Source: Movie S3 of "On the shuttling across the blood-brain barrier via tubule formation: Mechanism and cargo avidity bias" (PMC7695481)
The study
The authors use synthetic vesicles (polymersomes) carrying different numbers of angiopep-2, a peptide that binds the receptor LRP1, to study how cargo is handled by and transported across brain endothelial cells, the cells of the blood-brain barrier.

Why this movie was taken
It is live super-resolution (fast STED) imaging, to see the particles in more detail than confocal allows (resolution about 40 nm). Polarised mouse bEnd3 cells on a porous transwell membrane were given polymersomes with about 22 ligands each (A22-P), loaded with the fluorescent platinum dye PtA2, on the apical side. The movie is a deconvolved 3D rendering of a section of one cell, in top view; Movies S4 and S5 are described as the side and bottom views. Only the particle signal is rendered; no membrane or nucleus is shown. Colour is depth, not a second marker: blue 0 µm to red 7 µm (bar at top right). The x and y axes are in µm, with the box about 3.7 µm wide. One volume about every 6.7 s; the printed clock runs from 0 to about 6 min 37 s.

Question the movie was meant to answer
How is the particle signal arranged across the section and in depth, and how does it change over time?

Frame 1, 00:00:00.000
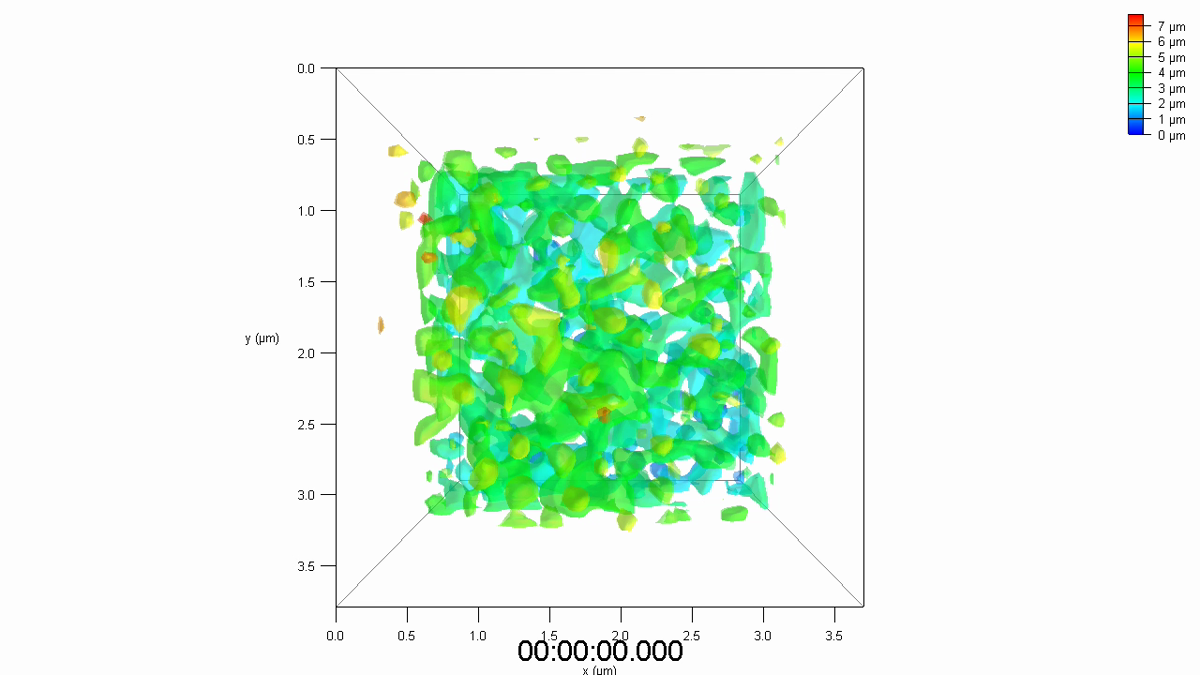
Brain endothelial cells seal the blood-brain barrier with tight junctions, so large cargo must cross through the cell, from the apical (blood) face to the basal (brain) face. LRP1 is one receptor that carries ligands across. Angiopep-2 on the polymersomes binds it, and about 22 copies per particle let one polymersome engage several receptors at once. In other work, strongly multivalent cargo is sorted to endosomes and lysosomes, while mid-avidity cargo crosses in tubular carriers stabilised by syndapin-2 (PMC8882007). The experiment asks what form the carriers take: separate round vesicles, or larger, connected, possibly tubular compartments.

At the first time point the cell section is already loaded, so the clock does not start at first binding. PtA2-loaded polymersomes fill a slab from about 1.5 to 4.5 µm. From above, cargo at 3–5 µm dominates, but it hides an equally dense lower part, which the companion side view shows. Sparse bodies flank the slab on both sides, at 5–7 µm, probably the apical side, and at 0–1 µm. Rounded bodies lie among elongated and branching ones several hundred nanometres long, too large for single particles of this type, which suggests cargo clustered in shared carriers. Without a membrane label, and with overlapping depths, continuous tubules cannot yet be distinguished from crowded vesicles, nor can crossing be inferred from one moment.

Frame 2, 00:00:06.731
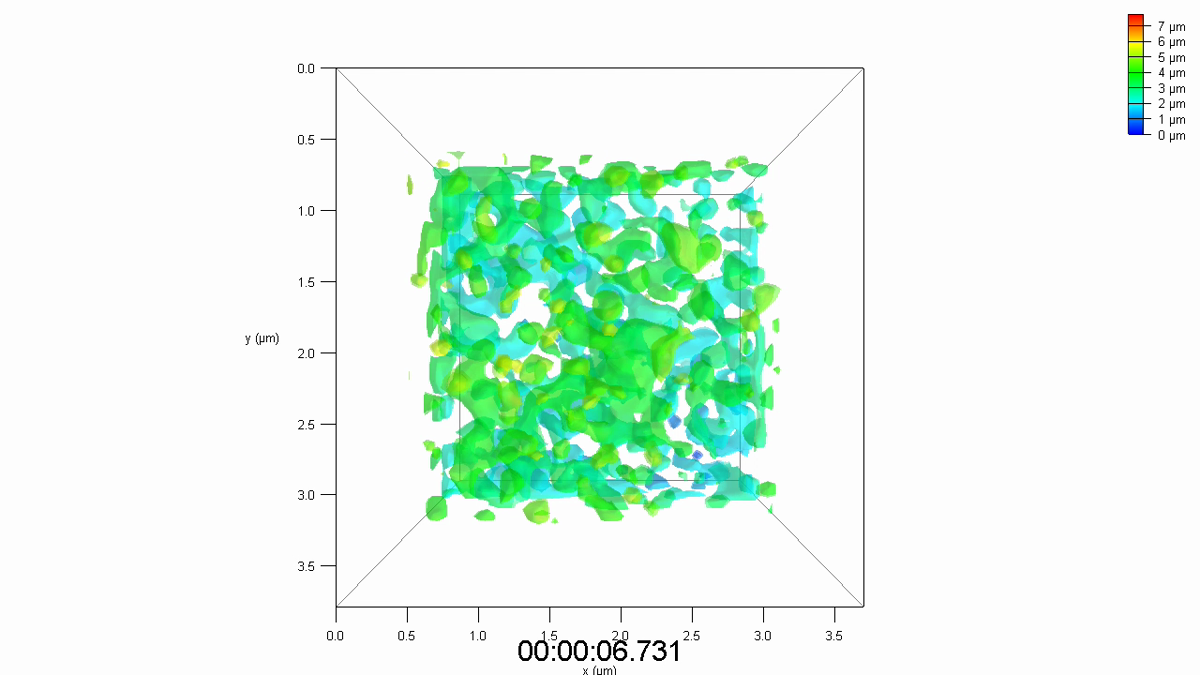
The cargo-bearing compartments appear to rearrange within a single 6.7 s interval. Few polymersome bodies can be matched to their earlier shapes, although the main slab of cargo stays at about 1.5–4.5 µm. The sparse 6–7 µm spots are gone, and several 5–6 µm bodies have shrunk or vanished. Gaps have opened beside the centre, exposing 2–3 µm cargo beneath, while a broad, seemingly joined mass persists centrally.

Motor-driven endosomal membranes can move at about a quarter of a micrometre per second in HeLa cells (PMC10690479), enough for over a micrometre between volumes, so this turnover is plausible for mobile carriers that also fuse or split. Loss of the uppermost spots alone might suggest inward movement. However, the companion side and bottom views show that most of the 0–1 µm bodies disappear in the same interval, so cargo is not passing from the apical to the basal side. Bleaching, or weak signal at both extremes falling below the rendering threshold, fits better. Carriers moving during a volume scan could also look stretched, which weakens a tubule reading from elongated shapes.

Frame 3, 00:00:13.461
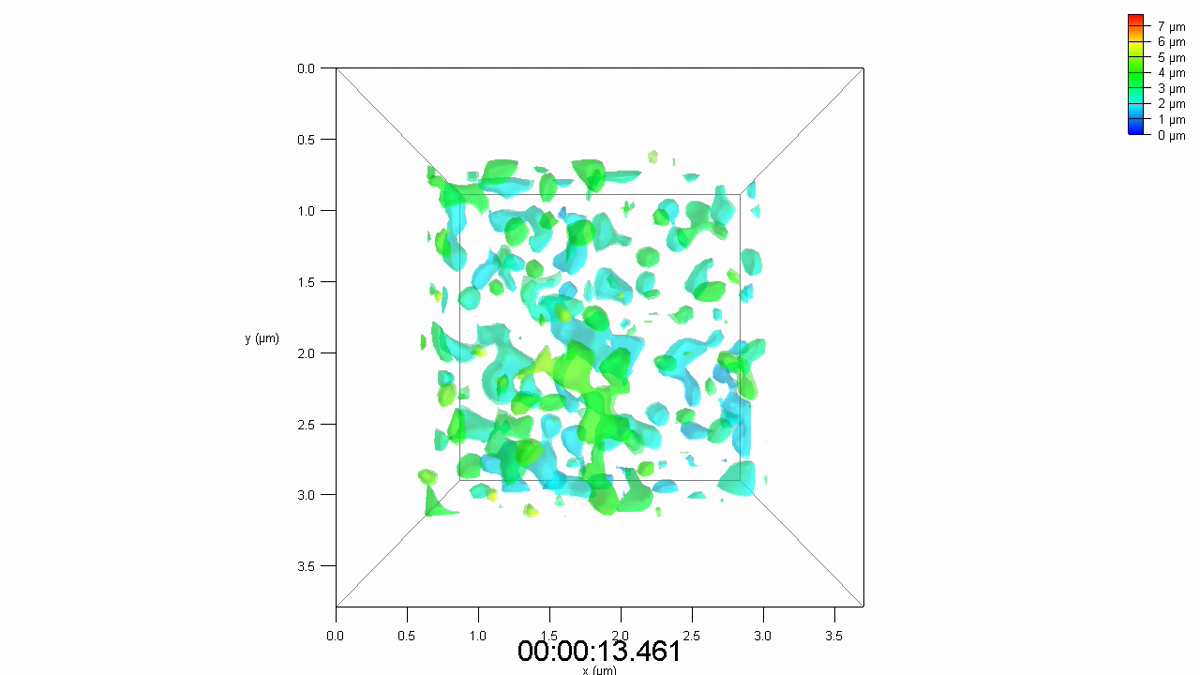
The cell now shows far less polymersome cargo, thinned at every depth and across the whole section, with few spots left near 5–6 µm and almost none below 1 µm. Clearing this much cargo within 6.7 s by transcytosis or lateral traffic seems unlikely, and the deeper levels gain nothing. Bleaching, or signal falling below the rendering threshold, is likelier, and either would also make carriers seem to change shape.

What remains is informative. The companion side view now shows two layers of cargo, at about 2 and 4 µm, with a sparser zone near 3 µm between them. In a flat endothelial cell these might lie towards the basal and apical faces, or below and above an organelle, but no membrane or nucleus is labelled to tell. In the upper layer, the broad central mass has reduced to a branching chain over a micrometre long. Its bright core could be cargo concentrated in tubular or clustered carriers, but close vesicles blurred together could look the same. Net basal transfer is still not shown.

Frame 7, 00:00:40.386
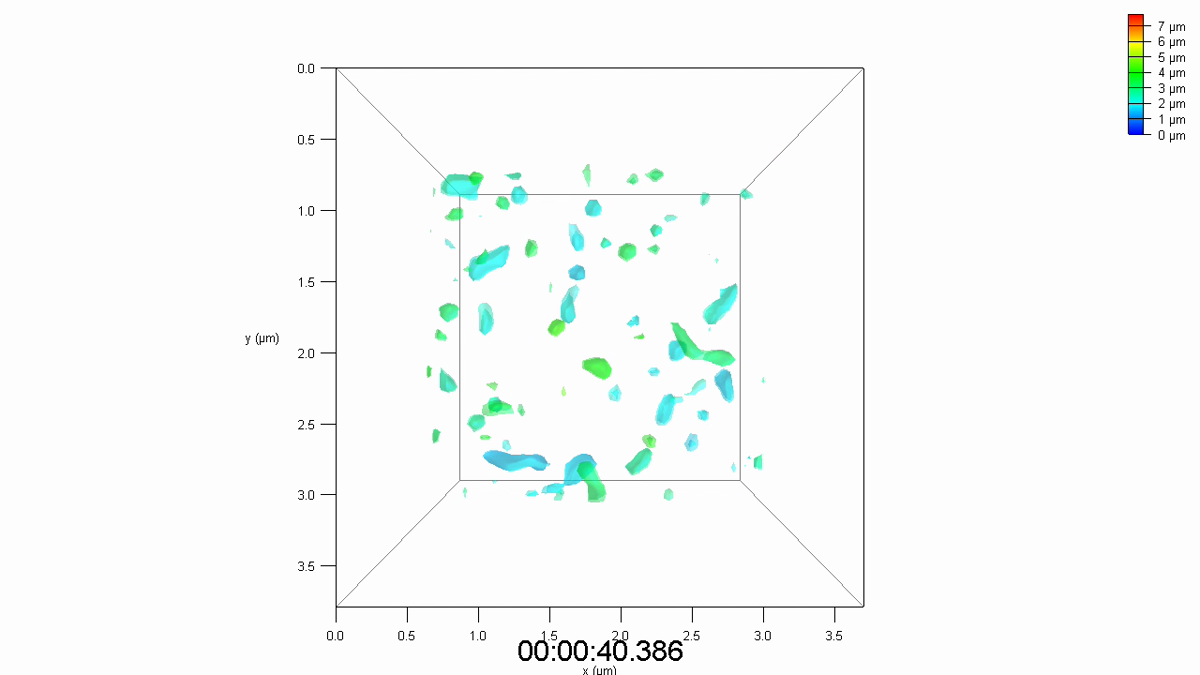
The section's polymersome signal does not decline steadily: after thinning further, it rebounds by about 27 s at several depths, then falls within two volumes to a few dozen isolated bodies. Irreversible bleaching cannot explain that rebound. Cargo may move in and out of the section, but such section-wide swings within seconds more likely include changes in focus, or in brightness relative to the rendering threshold. Both the lower and upper layers take part.

The central branching chain breaks up, masses join again around the rebound, and almost none persists at 40 s. The connections therefore seem transient or close to threshold, rather than a stable tubular network. Several surviving bodies are still elongated or bent, roughly 0.5–0.8 µm long once perspective is allowed for. Standing apart, they are less easily explained by overlapping depths and could be short tubular carriers, although a row of unresolved particles or motion during the scan remains possible. Most lie at 2–4 µm, with no build-up at the deepest levels, so net basal delivery is still not shown.

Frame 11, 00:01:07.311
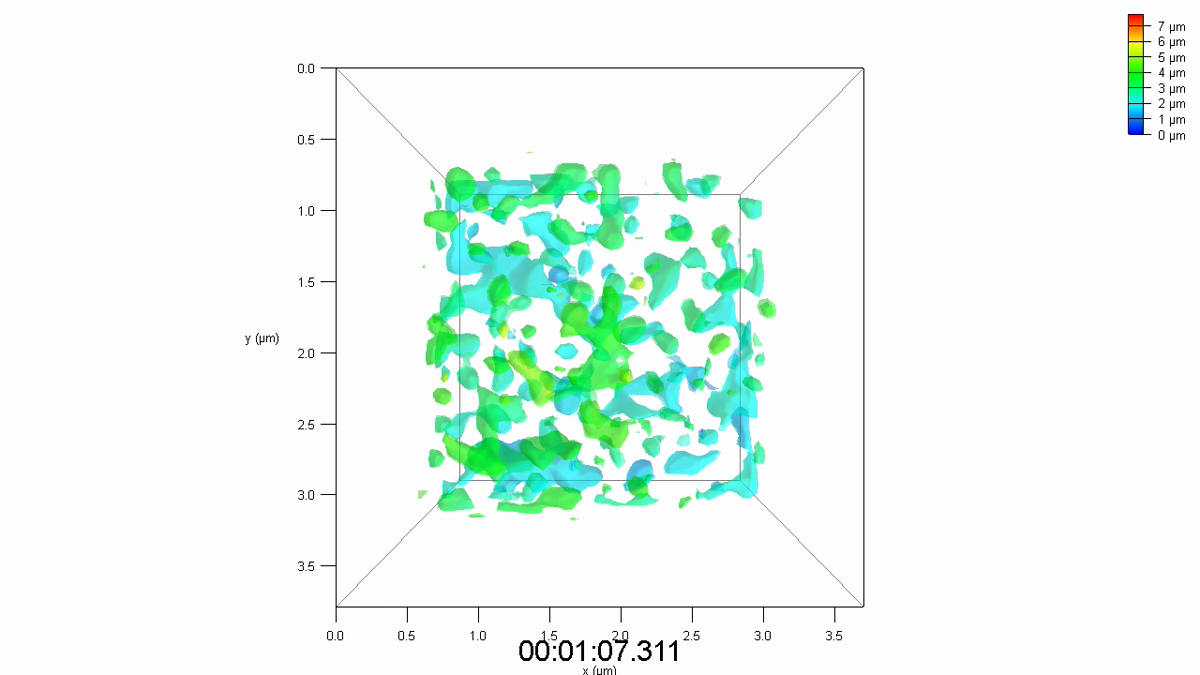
The cell section is rich in polymersome cargo again after dropping to about twenty bodies near 47 s. Recovery is slight at first, then steep over the last two volumes. Cargo reappears in the lower layer near 2 µm and the upper layer near 4 µm together, with almost none nearer the apical surface. A wave of fresh apical uptake moving inward is therefore not supported. Carriers could enter sideways from neighbouring cytoplasm, but so synchronous a swing more likely reflects changing focus or detected brightness.

Some regions keep cargo through the trough: near the centre at about 4 µm, and toward one edge at about 1–2 µm. These may be local concentrations of loaded carriers, although individual bodies cannot be tracked. At 61 s, a smoothly curved body about 0.9 µm long is a good candidate for a short tubule. By 67 s, a branching mass fills that central region, but bodies everywhere look more joined as signal rises, so fusion is not shown. Nor is net basal delivery.

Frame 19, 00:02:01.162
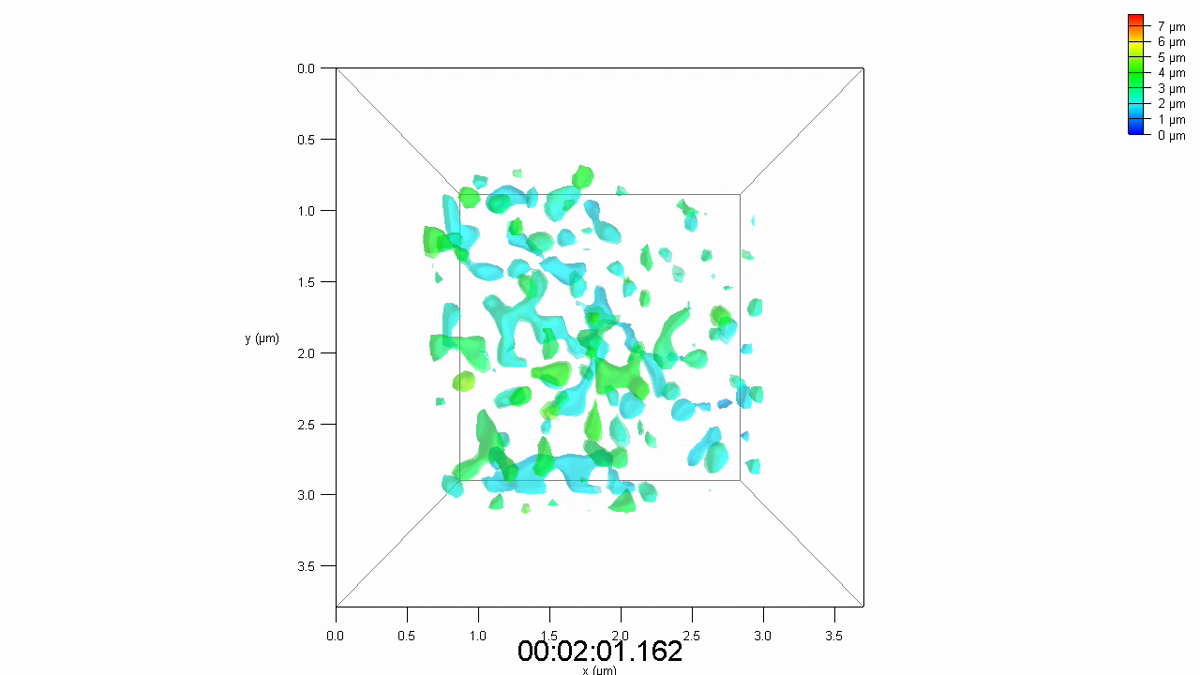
Polymersome cargo in the cell keeps returning to the same few places while its outlines change from volume to volume. Signal is high at 67–74 s, dips at 81 s, returns by 87 s, thins by 101 s, rebounds fully by 108 s, then falls to about 60% of its peak area by 121 s. A complete recovery within one volume, in both the lower and upper layers, again favours changing detection over repeated loading and emptying.

A mass at about 4 µm near the centre recurs throughout, reshaping and fragmenting, as does a 1–2 µm band along one edge, although deconvolution is less reliable at the boundary. Such persistence suggests locally retained clusters of carriers, perhaps endosomal, rather than freely dispersing particles.

At 121 s, a branched body, perhaps 0.8 µm across, stands out at 2–3 µm despite low signal. It could be a branched tubule, but 6.7 s earlier the region held a differently curved body, so remodelling, replacement and touching vesicles remain possible. The deepest levels gain no cargo, so basal delivery is still not shown.

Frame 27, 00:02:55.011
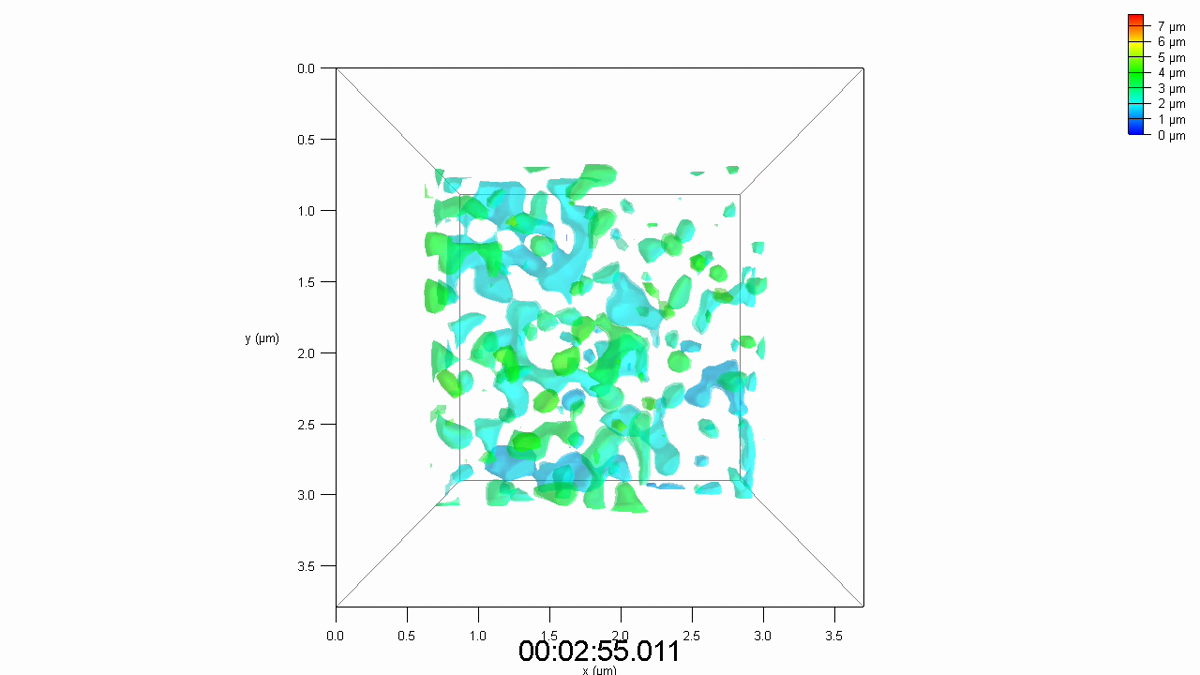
The cell section loses nearly all its visible polymersome cargo a second time, reaching a few dozen small bodies at 141–148 s, then recovers faintly at 155 s and strongly by 168–175 s. The lower layer near 2 µm and the upper layer at 3–4 µm return together and nothing leads from the apical side, so a changing detection level still explains this better than reloading.

At 128 s, a ring over half a micrometre across surrounds a nearly cargo-free core at about 4 µm near the centre. It could be a curved tubule, cargo lining a large endosome, or touching vesicles. In other work on brain endothelium, the BAR-domain protein syndapin-2 associates with LRP1 in tubular carriers (PMC8882007), but it is not labelled here. The ring is gone by 141 s, and almost nothing marks that site at 148 s, so cargo recurs near the centre without staying continuously visible. The low edge keeps a body through the trough.

By 175 s, cargo at 2–3 µm forms branched masses over a micrometre across, with some at 1–2 µm near the edges. It rises with the general signal, so basal delivery remains unproven.

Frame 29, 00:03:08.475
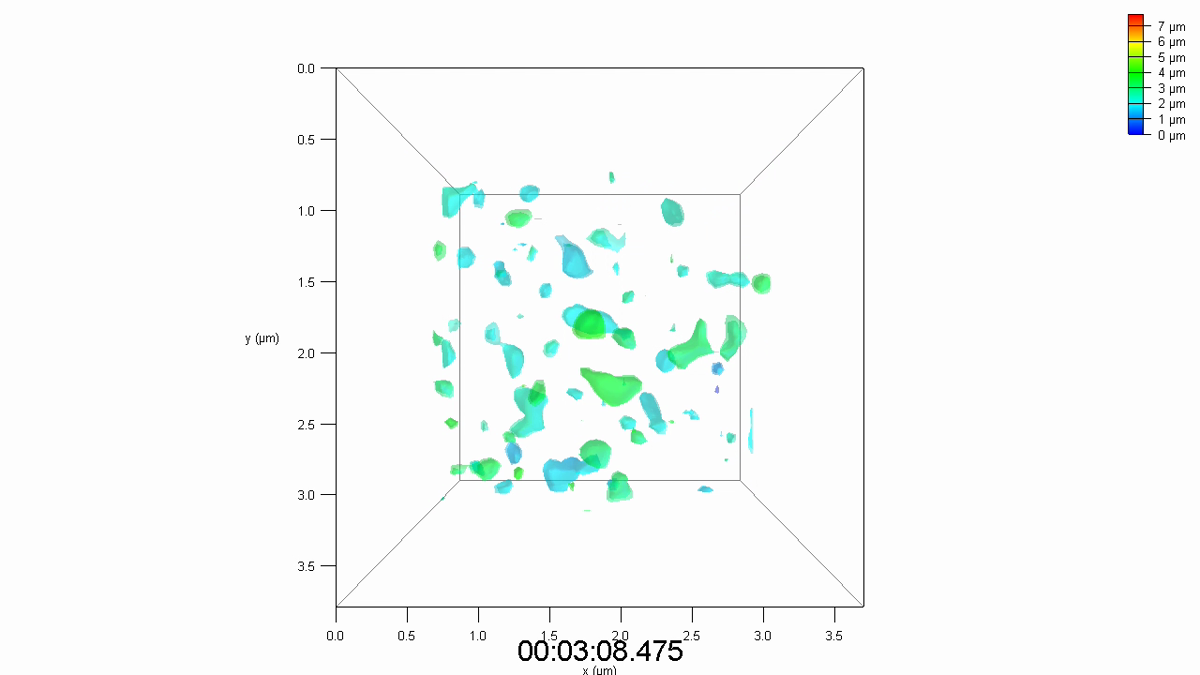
The cell section loses most of its visible polymersome cargo again, thinning by 181 s and leaving a few dozen bodies by 188 s. The lower and upper layers fall together and the deepest levels gain none, so changing detection remains likelier than export across the basal face. In the companion side view the zone near 3 µm between the layers holds little cargo, so no carrier is seen spanning from one to the other.

The thinning separates individual carriers. At 181 s a curved body at about 4 µm stands near the centre, roughly 1.2 µm long and a quarter of a micrometre wide, with a bent one nearby. These shapes fit tubules better than single polymersomes, though vesicles in a row or motion during the scan could mimic them. By 188 s a shorter wedge lies at the curved body's site; shortening, replacement or signal dropping below threshold are all possible. Cargo low in the cell along one edge again persists.

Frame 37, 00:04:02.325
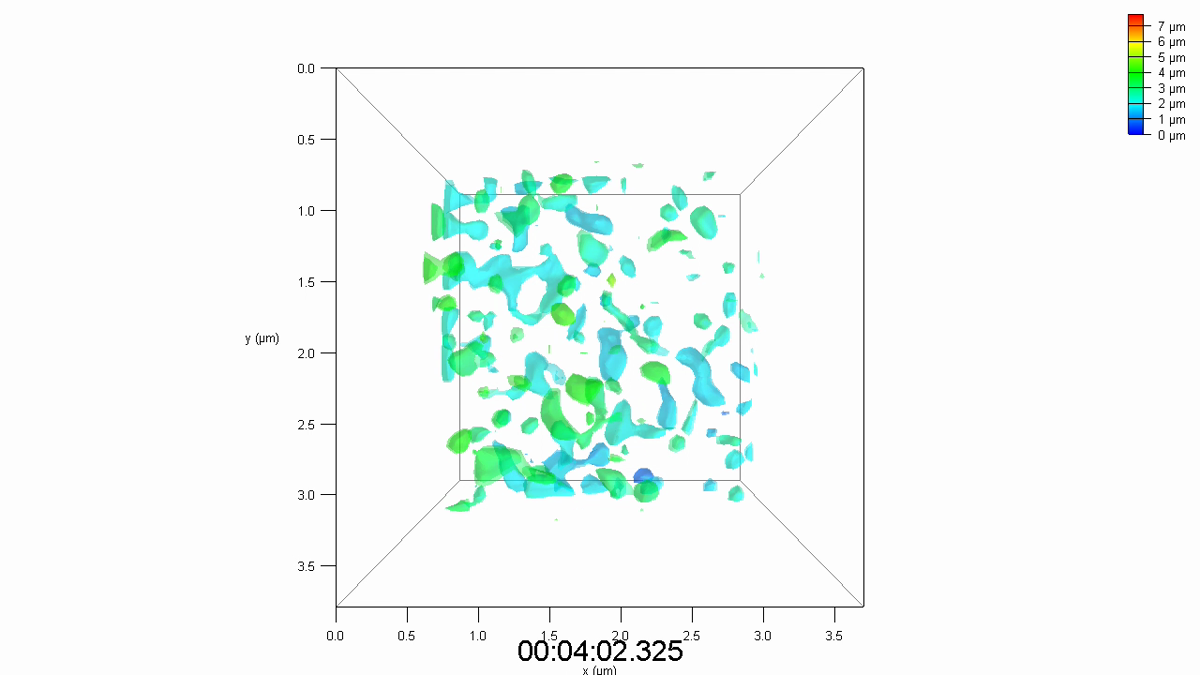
The cell section goes through another loss and return of visible polymersome cargo: it partly recovers at 195 s, falls to a few dozen bodies by 215 s, doubles in one volume at 229 s, dips slightly and rises further by 242 s. The lower layer near 2 µm and the upper one at 3–4 µm rise together, so changing detection still fits better than reloading. Nothing lies at 6–7 µm, and the deepest levels hold only isolated spots, so basal delivery remains unshown.

Even in the trough, cargo stays in the low edge band and near the centre at about 4 µm, through 235 s. That supports local retention at both sites.

At 222 s, while signal is sparse, a teardrop carrier trails a thin thread toward a smaller body, as expected of a tubule extending or about to divide, though scan motion could mimic it. By 242 s a ring with a side branch, over a micrometre long, appears at 2–3 µm. It could be a looped tubule or touching vesicles; emerging as signal surges, it does not prove fusion.

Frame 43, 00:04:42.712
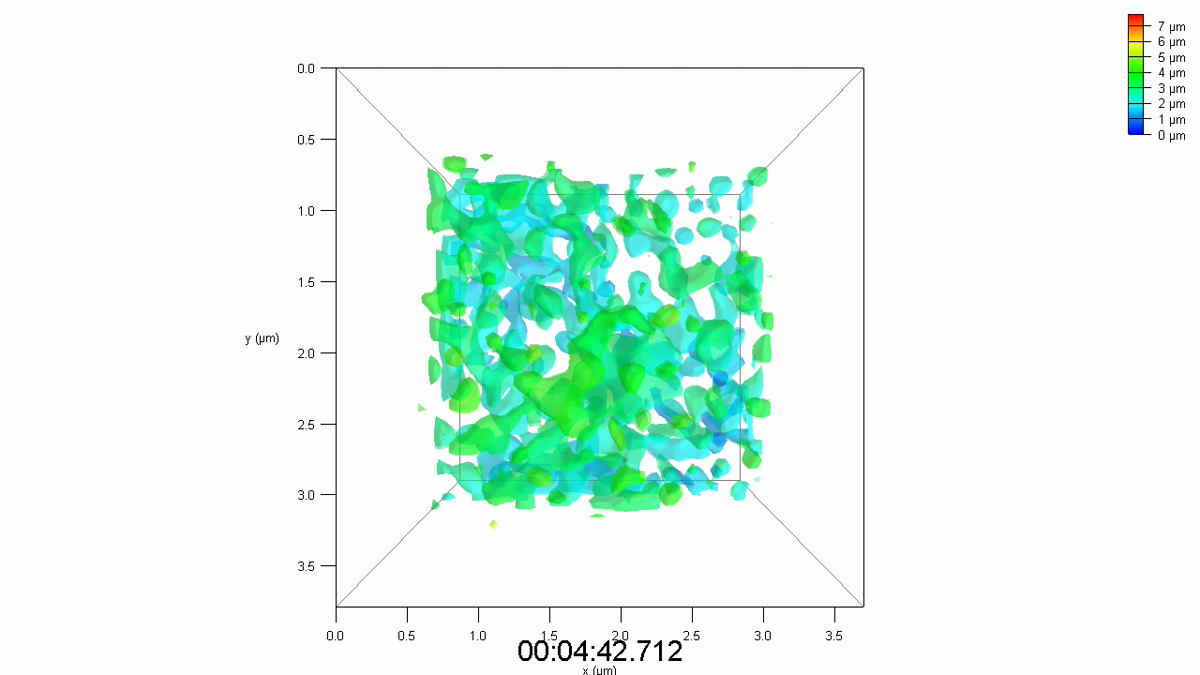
The cell section loses and regains its visible polymersome cargo once more: it peaks at 249 s, thins to a few dozen bodies by 269 s, then refills within two volumes to one of its densest states. Such fullness this late argues against bleaching having used up most of the PtA2. The lower layer near 2 µm and the upper one at 3–4 µm again return together, with none leading from the apical side, so changing detection still fits better than new uptake.

Through the trough, carriers stay near the centre and in the low edge band. There an elongated body at 1–2 µm, a little over 1 µm long at 256 and 269 s, looks shorter at 262 s. Recurrence at one site makes scan motion a poorer explanation; a tubule or retained row of vesicles fits better, although its length is unstable.

By 276 s, a branched central body at 3–4 µm, roughly 2 µm long, spans a site that held separate bodies. Tubule extension or joining is possible, but bridges rising above threshold would look identical. Cargo at 1–1.5 µm also increases by 283 s, but with everything above it, so basal delivery remains unshown.

